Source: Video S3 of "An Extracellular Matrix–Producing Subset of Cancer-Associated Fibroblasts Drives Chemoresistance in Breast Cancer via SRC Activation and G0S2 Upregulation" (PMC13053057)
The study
The authors grow human triple-negative breast cancer cells in a 3D collagen I gel inside a microfluidic "tumor-on-chip", alone or with primary fibroblasts isolated from patients' breast tumours (a subset called ECM-myCAFs), with or without chemotherapy, and film them to ask whether the fibroblasts influence cancer cell fate.

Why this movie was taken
It is the no-drug co-culture condition of a set of four (cancer cells alone or with ECM-myCAFs, each with or without doxorubicin). MDA-MB-231 cancer cells were pre-stained with a live dye (CellTrace, red); the ECM-myCAFs are unstained and seen only in transmitted light (grey). A caspase-3/7 reporter in the medium turns apoptotic cells green, whichever cell type they are. Cells were loaded at about 3.5 cancer cells per fibroblast; the fibroblast donor is not stated. Single panel, 5x objective, printed clock 0 to 72 h. Images were acquired every 30 min; the file has 73 frames, so probably one per hour. Scale bar 100 µm.

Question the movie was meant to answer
Without drug, how do the cancer cells and fibroblasts behave in the shared gel over 72 h, and which cells, if any, show the apoptosis signal, and when?

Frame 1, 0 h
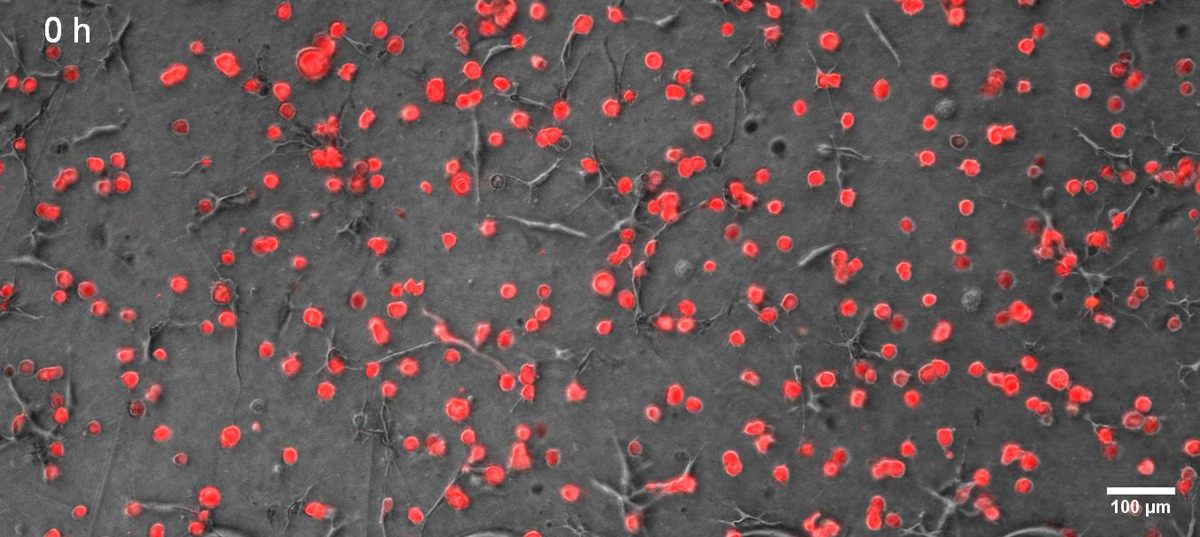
The two cell types share a collagen I gel but engage it differently so far. MDA-MB-231 cells are mesenchymal-like breast cancer cells that elongate in looser collagen but round up and bleb in denser gels (PMC11327030). Here nearly all the CellTrace-labelled cells are still rounded, single or in small groups, so they have probably not yet built much traction on the matrix after loading. The unstained ECM-myCAFs are contractile, matrix-producing fibroblasts, and many have already extended long, branched processes into the gel, which suggests firm adhesion. Several clusters of cancer cells sit against these processes; whether the fibroblasts gathered them or they were loaded together cannot be told from one frame. A few labelled cells are already elongated, and a few unstained round cells could be unspread fibroblasts, poorly labelled cancer cells or dead cells.

CellTrace binds proteins inside the cell and is shared between daughters, so dimming over days could reflect division. The caspase-3/7 reporter lights up when executioner caspases cleave it, in either cell type. Two labelled cells on the right, one of them beside a branched fibroblast, already show a faint signal; all others are negative, so this is a low-apoptosis starting point. Without doxorubicin, the film asks how the cells move, proliferate and interact, and how much death occurs spontaneously.

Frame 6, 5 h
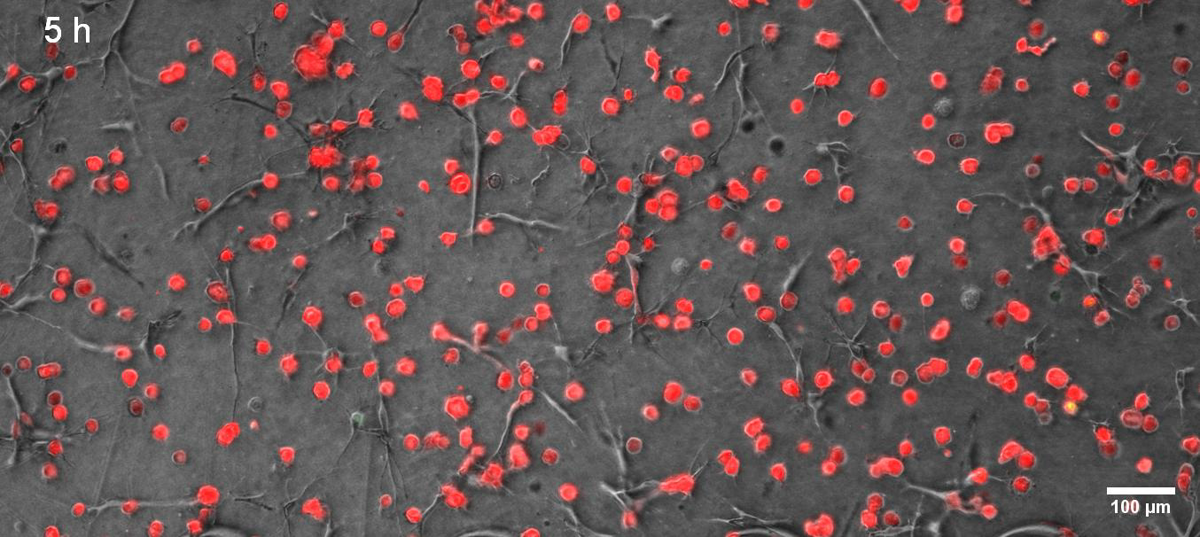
The fibroblasts are the active partner in these first hours, reshaping and crawling through the collagen while most cancer cells stay rounded and almost in place. Near the centre, an unstained process grows hour by hour beside a labelled pair until it spans roughly 100 µm, and a neighbouring spindle pulls clear of the same group between 3 and 5 h. This extend-and-retract cycle probably reflects actin-driven protrusion and myosin contraction against adhesions to the fibres. One fibroblast left of centre fares differently: it is spread and forked at 1 h, but by 2 h only a thin wavy strand and a few scraps remain, and it does not re-extend, so it has probably lost its adhesions. A few cancer cells respond: one near the centre stretches along a fibroblast process from about 2 h, perhaps using it as a track.

The two CellTrace-labelled cells that were faintly caspase-3/7-positive at 0 h stay positive, and a third, more weakly labelled one joins by 1 h and brightens to 5 h, with little recruitment of others. Such early death probably reflects loading damage rather than fibroblast killing. A faint signal also emerges in a cell with little or no CellTrace beside fibroblast processes; its identity is uncertain.

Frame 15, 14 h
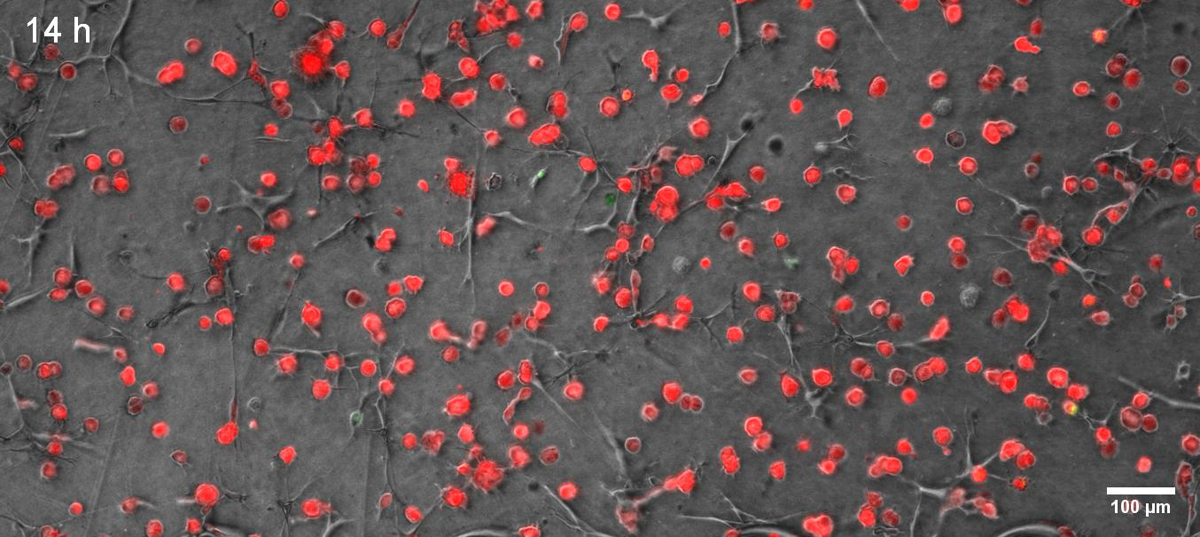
Three fates now appear side by side: fibroblasts remodelling, a fibroblast dying and a cancer cell dividing. Left of centre, a long spindle-shaped fibroblast shortens and becomes a broad, branched cell between 8 and 14 h. Another lengthens a process ending in a forked tip, probably as new adhesions on the fibres let it pull forward. In contrast, the strand left by the fibroblast that collapsed at 2 h gains caspase-3/7 signal from 6 h and peaks around 13 h. It carries no CellTrace and was spread and branched earlier, so this is probably fibroblast apoptosis.

At the right edge, a dim CellTrace-labelled cell touching a fibroblast stretches at 11 h and is two cells by 12–13 h; both put out processes by 14 h. This is convincing division, though there is no wave of it.

Left of the central chain, a large labelled cell roughens from 5 h, flares with reporter at 7 h and then shrinks. A second, beside the upright process, is smooth at 7 h but ragged and surrounded by labelled fragments from 8 h; a third gains a radial fringe. These two stay negative, so blebbing, non-apoptotic breakdown or vigorous protrusion are possible. Most cancer cells remain rounded and nearly stationary.

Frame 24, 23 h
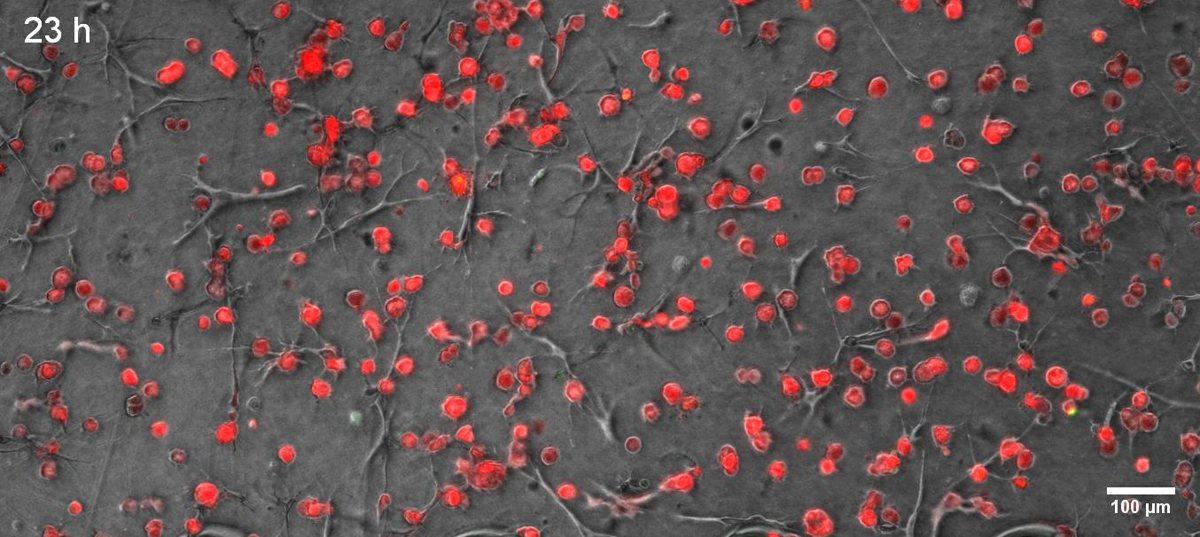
Apoptosis clarifies one earlier ambiguity: the large CellTrace-labelled cell beside the upright fibroblast process, ragged and shedding fragments since 8 h, turns faintly caspase-3/7-positive at about 15 h, is clear by 20–21 h and brightens to 23 h. It has not moved, so raggedness preceded detectable signal by about 7 h, which suggests early damage rather than vigorous protrusion. Meanwhile the signal in the dead fibroblast strand falls sharply by 15 h and its short remnant stays faintly positive, probably as cleaved reporter leaks out. A small unlabelled round body below the central chain also carries weak signal between 19 and 24 h; it could be part of a fibroblast. Death remains scattered.

A second division occurs: a dim, isolated round cell in the upper left furrows at 18 h and is two equal, smooth daughters by 19–20 h, still intact at 23 h. Both daughters from the earlier division at the right edge also persist. Most other cancer cells remain rounded and local.

The fibroblasts keep remodelling. One on the left stretches into a thick, forked cell about 150 µm long, and a forked process near the centre spreads into finer branches. This probably reflects adhesion turnover as they probe and pull on collagen.

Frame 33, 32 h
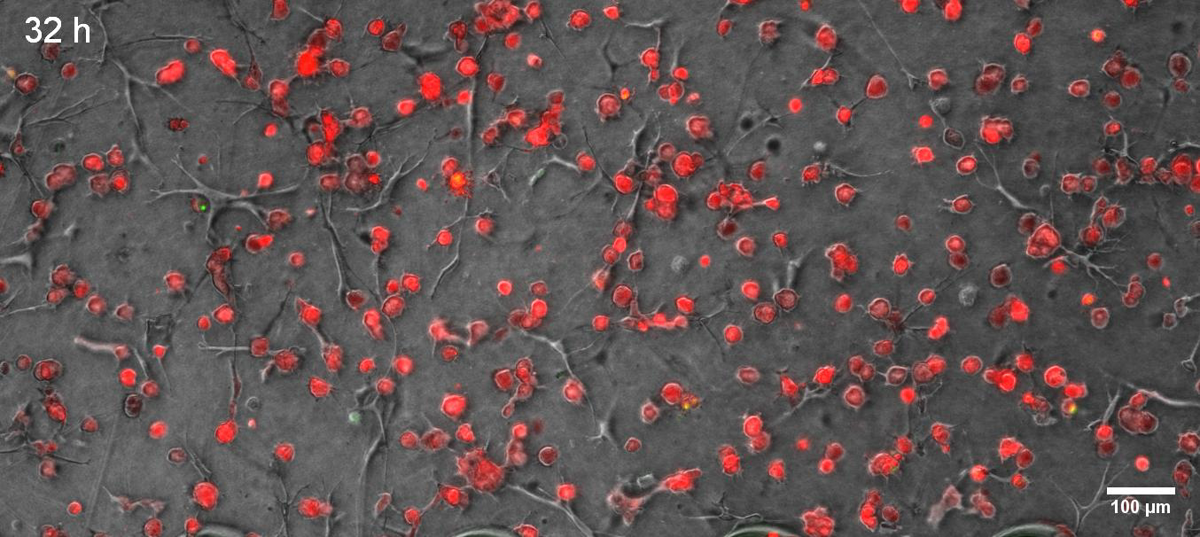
The fibroblasts keep turning over their grip on the collagen. Left of centre, one extends a process out of a cancer-cell cluster from about 24 h until its tip reaches a dim labelled cell some 150 µm away. Its neighbour pulls in a long trailing arm after 29 h and is compact by 32 h, a quick shortening that suggests the rear adhesions let go under myosin tension. The thick forked fibroblast on the left grows a further arm and becomes star-shaped.

A dim CellTrace-labelled cell touching that forked fibroblast, already crumpled at 24 h, gains weak caspase-3/7 signal by 26 h, which then concentrates into a bright spot, probably as the cell and its chromatin condense. Contact alone does not explain this death, because many touching cells stay negative. A few other signals are brief: the shrunken cell left of the central chain that flared at 7 h flashes again at 25 h only. Apoptosis is still sporadic.

The two daughters born in the upper left shrivel together between 24 and 28 h, without reporter signal. That both fail at once suggests a shared fault, perhaps from the division itself, and a death that executioner caspases do not report at this stage. The daughters at the right edge stay alive-looking. Most cancer cells remain rounded and local.

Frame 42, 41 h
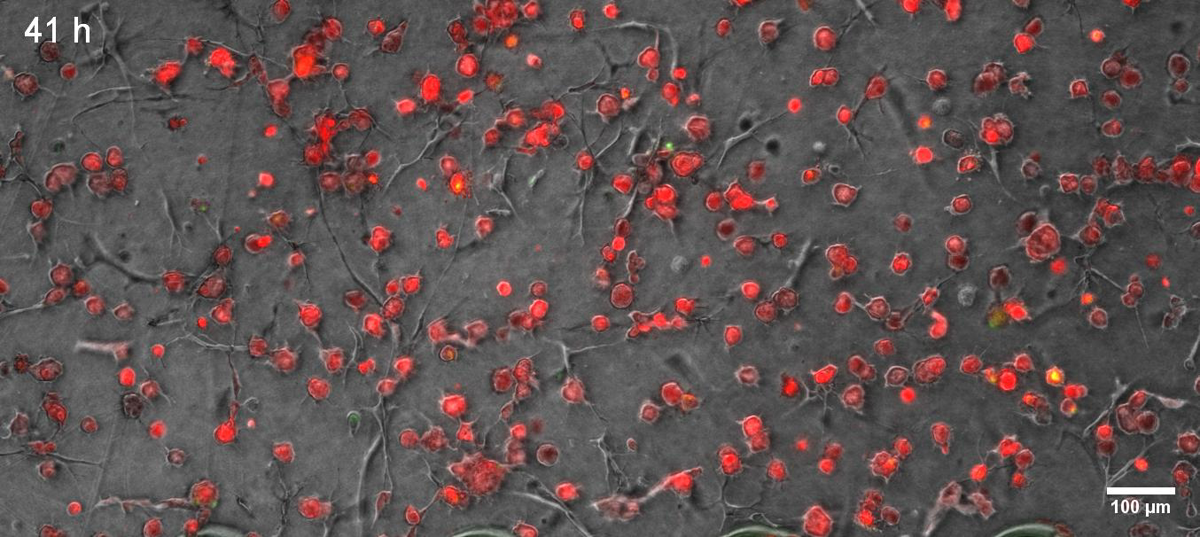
The star-shaped fibroblast on the left lets go of most of its anchors and relocates. Its right-hand arm thins to a thread by 35 h, and by 36 h the cell has narrowed and runs down toward a dim labelled pair, which becomes rounder and bristly with fine processes as the fibroblast reaches it. This probably reflects rear adhesions failing while myosin pulls the body toward the remaining ones. The caspase-3/7-positive cell it had touched stays behind and fades, so that signal was not in the fibroblast.

Apoptosis becomes somewhat more frequent but stays scattered. A labelled cell at the upper right turns positive by 35 h. At the lower right, a dim cell gains diffuse signal from about 36 h and loses CellTrace, probably leaking through a failing membrane, and a bright cell lights strongly by 38 h. Many of their neighbours stay negative, and several weaker signals appear elsewhere. Most cancer cells remain rounded and local, with no clear division.

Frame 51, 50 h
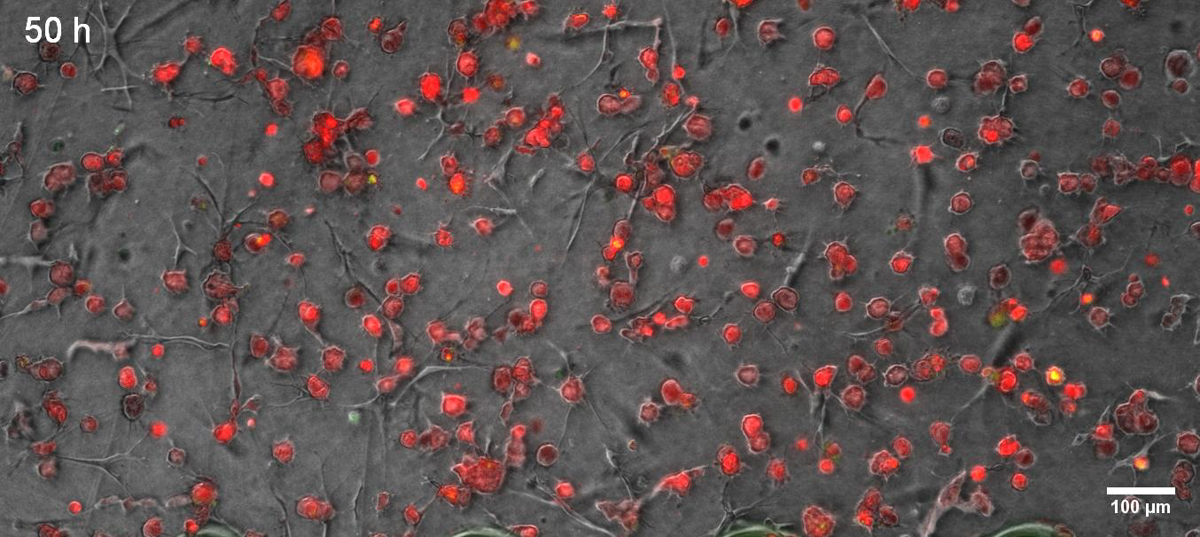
Apoptosis continues as isolated events while the fibroblasts keep exchanging old grips on the collagen for new ones. In the left part of the gel, a bright CellTrace-labelled cell gains a compact caspase-3/7 spot by 48 h and keeps it at 50 h. A cell in the central chain is positive from about 43 h, and one at the lower right, rising slowly, is clear by 48 h. A small round CellTrace-labelled cell near the top already has weak signal, flares at 45 h and fades by 50 h while its CellTrace falls too, so both are probably leaking through a failing membrane. Below the bright cluster left of centre, a cell that has been shrunken since about 30 h carries weak signal and flares at 50 h, another case of collapse long before strong signal. Most neighbours stay negative.

On the left, a thick fibroblast arm withdraws from a labelled cell by 42 h and then blurs, probably as the fibroblast moves out of focus; the labelled cell stays rounded and negative. Nearby, a branched process grows upward from the dim labelled pair from about 44 h. One cell of that pair becomes ragged with a dark centre by 47 h, yet without reporter signal: possibly a large vacuole or early damage. I see no clear division.

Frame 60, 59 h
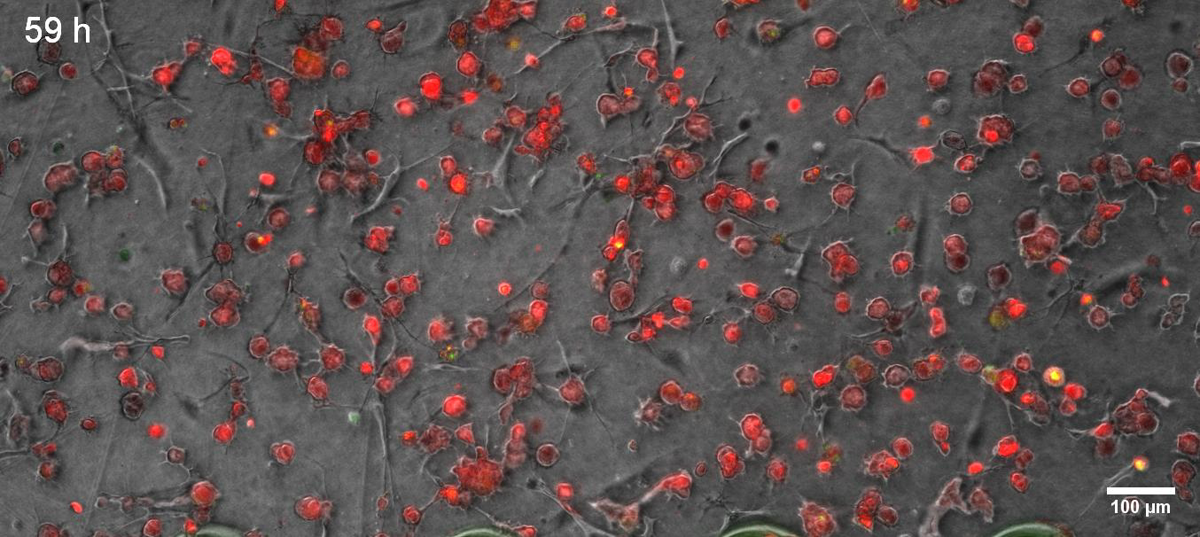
Death and fibroblast migration run side by side here, and one cancer cell shows the apoptotic sequence unusually clearly. Left of centre, a bright, compact CellTrace-labelled cell becomes lobed by 53 h, gains a caspase-3/7 spot by 54 h, then by 56 h turns ragged with diffuse signal as its CellTrace fades. This order fits caspase-driven blebbing followed by a leaking membrane, so the two-lobed stage was probably not division. The very large labelled cell near the top that grew a radial fringe around 10 h takes a slower route: weak signal has been climbing in it since the 30s of hours, it flares at 56 h, and both signals dim by 58–59 h, suggesting similar leakage. A small cell nearby turns positive by 52 h, and a cell in the bright cluster below by about 54 h. Most neighbours stay negative.

Right of that cluster, a fibroblast extends a process toward it until 56 h, then between 56 and 58 h shortens its rear and becomes a broad, branched cell next to it, probably pulled forward by myosin. Reporter signal in and beside the cluster precedes its arrival, so this contact did not start those deaths.

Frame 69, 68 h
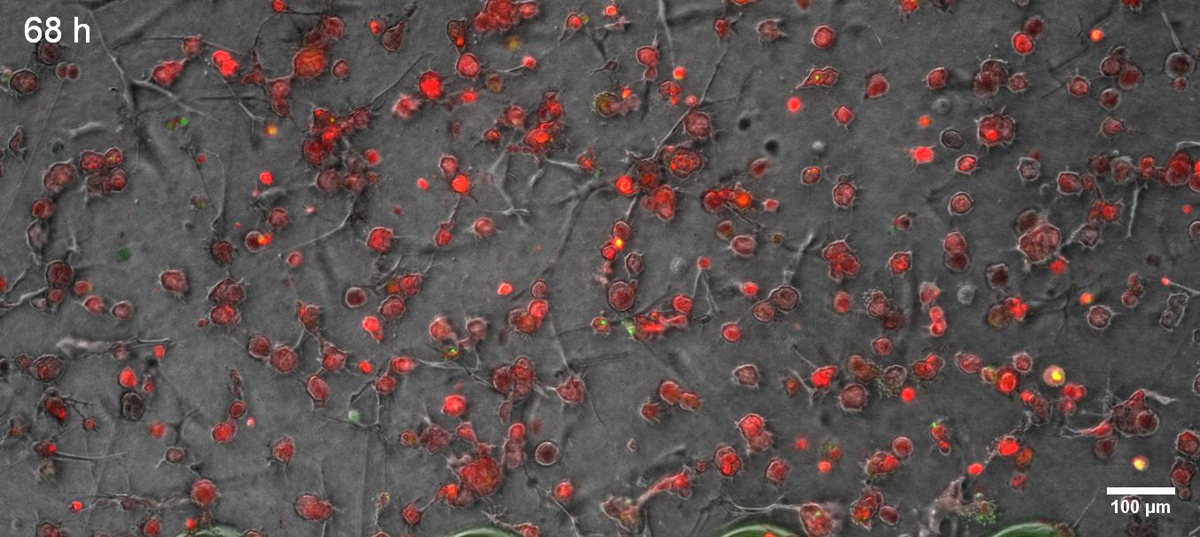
Apoptosis still strikes single cells, and those newly dying carry CellTrace, so most are probably cancer cells. Near the lower edge, one of two joined, broad, dim CellTrace-labelled cells starts to bleb at 60 h, is granular by 62 h and gains reporter speckles from about 63 h, while its partner stays largely negative. Its faint dye, absent from the fibroblasts, favours a cancer cell. Below the central chain, a labelled cell has a beaded tail beside it by 65 h; the beads turn positive at 66 h and the cell at 67 h, as if it is shedding apoptotic fragments, although neighbours could contribute. A large cell above the central cluster becomes ragged, gains diffuse signal from 66 h and loses CellTrace by 68 h. A nearby cell shrinks between 60 and 64 h without clear signal.

The two daughters that shrivelled in the upper left after 24 h now turn positive too, one strongly at 65–66 h, almost 40 h after their collapse. This probably marks late breakdown of dead remains rather than the moment of death.

Other fibroblasts stay motile: right of centre, one extends a process from a labelled pair by 64 h, and by 68 h seems to have moved its body roughly 75 µm away, probably after its rear adhesions released.

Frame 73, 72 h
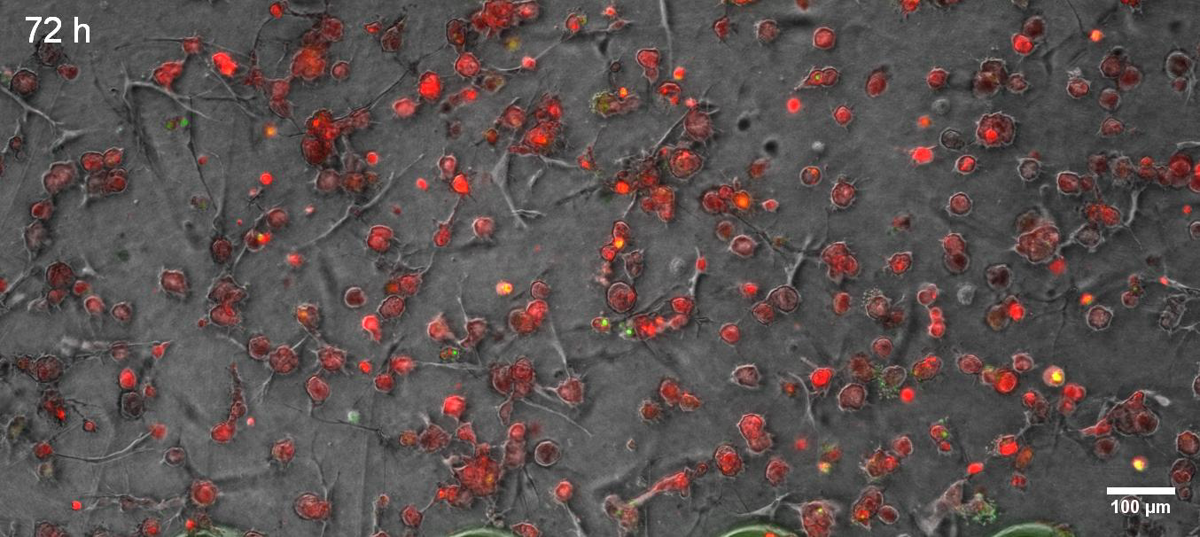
Apoptosis is still arising one cell at a time at the end of the film, while most cells of both types lack caspase-3/7 signal. Left of the lower central chain, a compact, bright CellTrace-labelled cell has little signal at 68 h, turns positive by about 70 h and stays so. It is small and rounded beforehand, so it may already have been shrinking. Below the chain, the labelled cell and the beaded fragments beside it keep bright, compact spots and brighten further to 72 h, consistent with a dying cell breaking up. A dim cell beside the chain crumples between 69 and 72 h without clear signal.

Living fibroblasts still remodel: right of the chain, two thin processes below a labelled cell give way to one thicker arm, probably as one adhesion fails and the other carries the tension.

Over 72 h, the fibroblasts stay motile and most cancer cells stay rounded and local, with trackable ones ending only a few micrometres from where they began. At least two divided, one leaving surviving daughters and one leaving daughters that shrivelled, but cell number does not visibly rise. Scattered death beside many negative touching cells argues against contact killing, but this film alone cannot show whether fibroblasts protect.

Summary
Two cell types share a collagen I gel and behave very differently. The ECM-myCAFs are already branched at 0 h. Through 72 h they extend, shorten and relocate their processes, probably by cycling adhesions while myosin pulls on the collagen. Examples are the fibroblast that grows a process across 24–32 h, the star-shaped one that releases its anchors around 35–36 h, and the rapid reshaping at 56–58 h. One instead collapses by 2 h and turns caspase-3/7-positive from 6 h, a probable fibroblast death. MDA-MB-231 cells mostly stay rounded and local: those that could be followed throughout ended a median of about 3 µm from where they began. At least two divide, at 11–13 h and 18–20 h, but total number stays roughly flat. About half of the isolated, trackable cells lose more than half their CellTrace and widen from about 21 to 26 µm. Growth and division both dilute the dye; uniform bleaching fits poorly, because other cells stay bright. Caspase-3/7 activation is faint in two cells at 0 h, stays sporadic, and becomes more frequent after about 35 h: roughly 7 clear spots at 24 h, 18 at 48 h and 34 at 72 h. Most cells remain reporter-negative.

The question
The movie answers this partly. Fibroblasts remain motile and cancer cells mostly rounded and local. The cancer-alone, no-drug film shows equally local cells and similar dimming, so fibroblasts are not needed for either. Apoptosis occurs mainly in scattered CellTrace-labelled cells. The clearest probable fibroblast death is early, at 6–14 h; the late candidates carry some CellTrace and are more likely cancer cells. The fibroblast-alone film also shows scattered reporter-positive cells, so fibroblast death need not involve cancer cells. Many cancer cells touching fibroblasts stay negative, which argues against general contact killing. In a related chip, undrugged MDA-MB-231 cells died at about 5% per 10 h, and adding CAFs raised this slightly (PMC8034728). Proliferation occurs but is rare or partly hidden in clusters. Whether fibroblasts protect cancer cells needs the doxorubicin movies, with counts.

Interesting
1. Cancer cells diverge: many become larger, dimmer and bristly by 41–72 h, while others stay small and bright. Among isolated tracked cells, those that kept their dye were more often reporter-positive at 72 h (about 18% against 5%), so bright, compact cells may be arrested or failing ones. Fairly sure of the divergence, unsure of its cause. Test with a viability dye, EdU and a cell-cycle reporter, tracking CellTrace per cell.

2. Damage can long precede reporter signal: one cell is ragged from 8 h and faintly positive at 15 h, and two daughters shrivel at 24–28 h but turn clearly positive only around 65 h. This could mean slow commitment, non-apoptotic death, weak reporter access or late breakdown of remains, so reporter onset may misdate death. Moderate confidence. Test with a membrane-integrity dye, caspase inhibition and higher magnification.

3. Fibroblasts repeatedly extend toward or travel to cancer cells, as at 24–32, 36–41 and 56–58 h. They could be following collagen strain, cancer-cell signals or chance. Low confidence. Test by tracking directional bias, imaging collagen and comparing beads with cancer cells, with and without myosin inhibition.

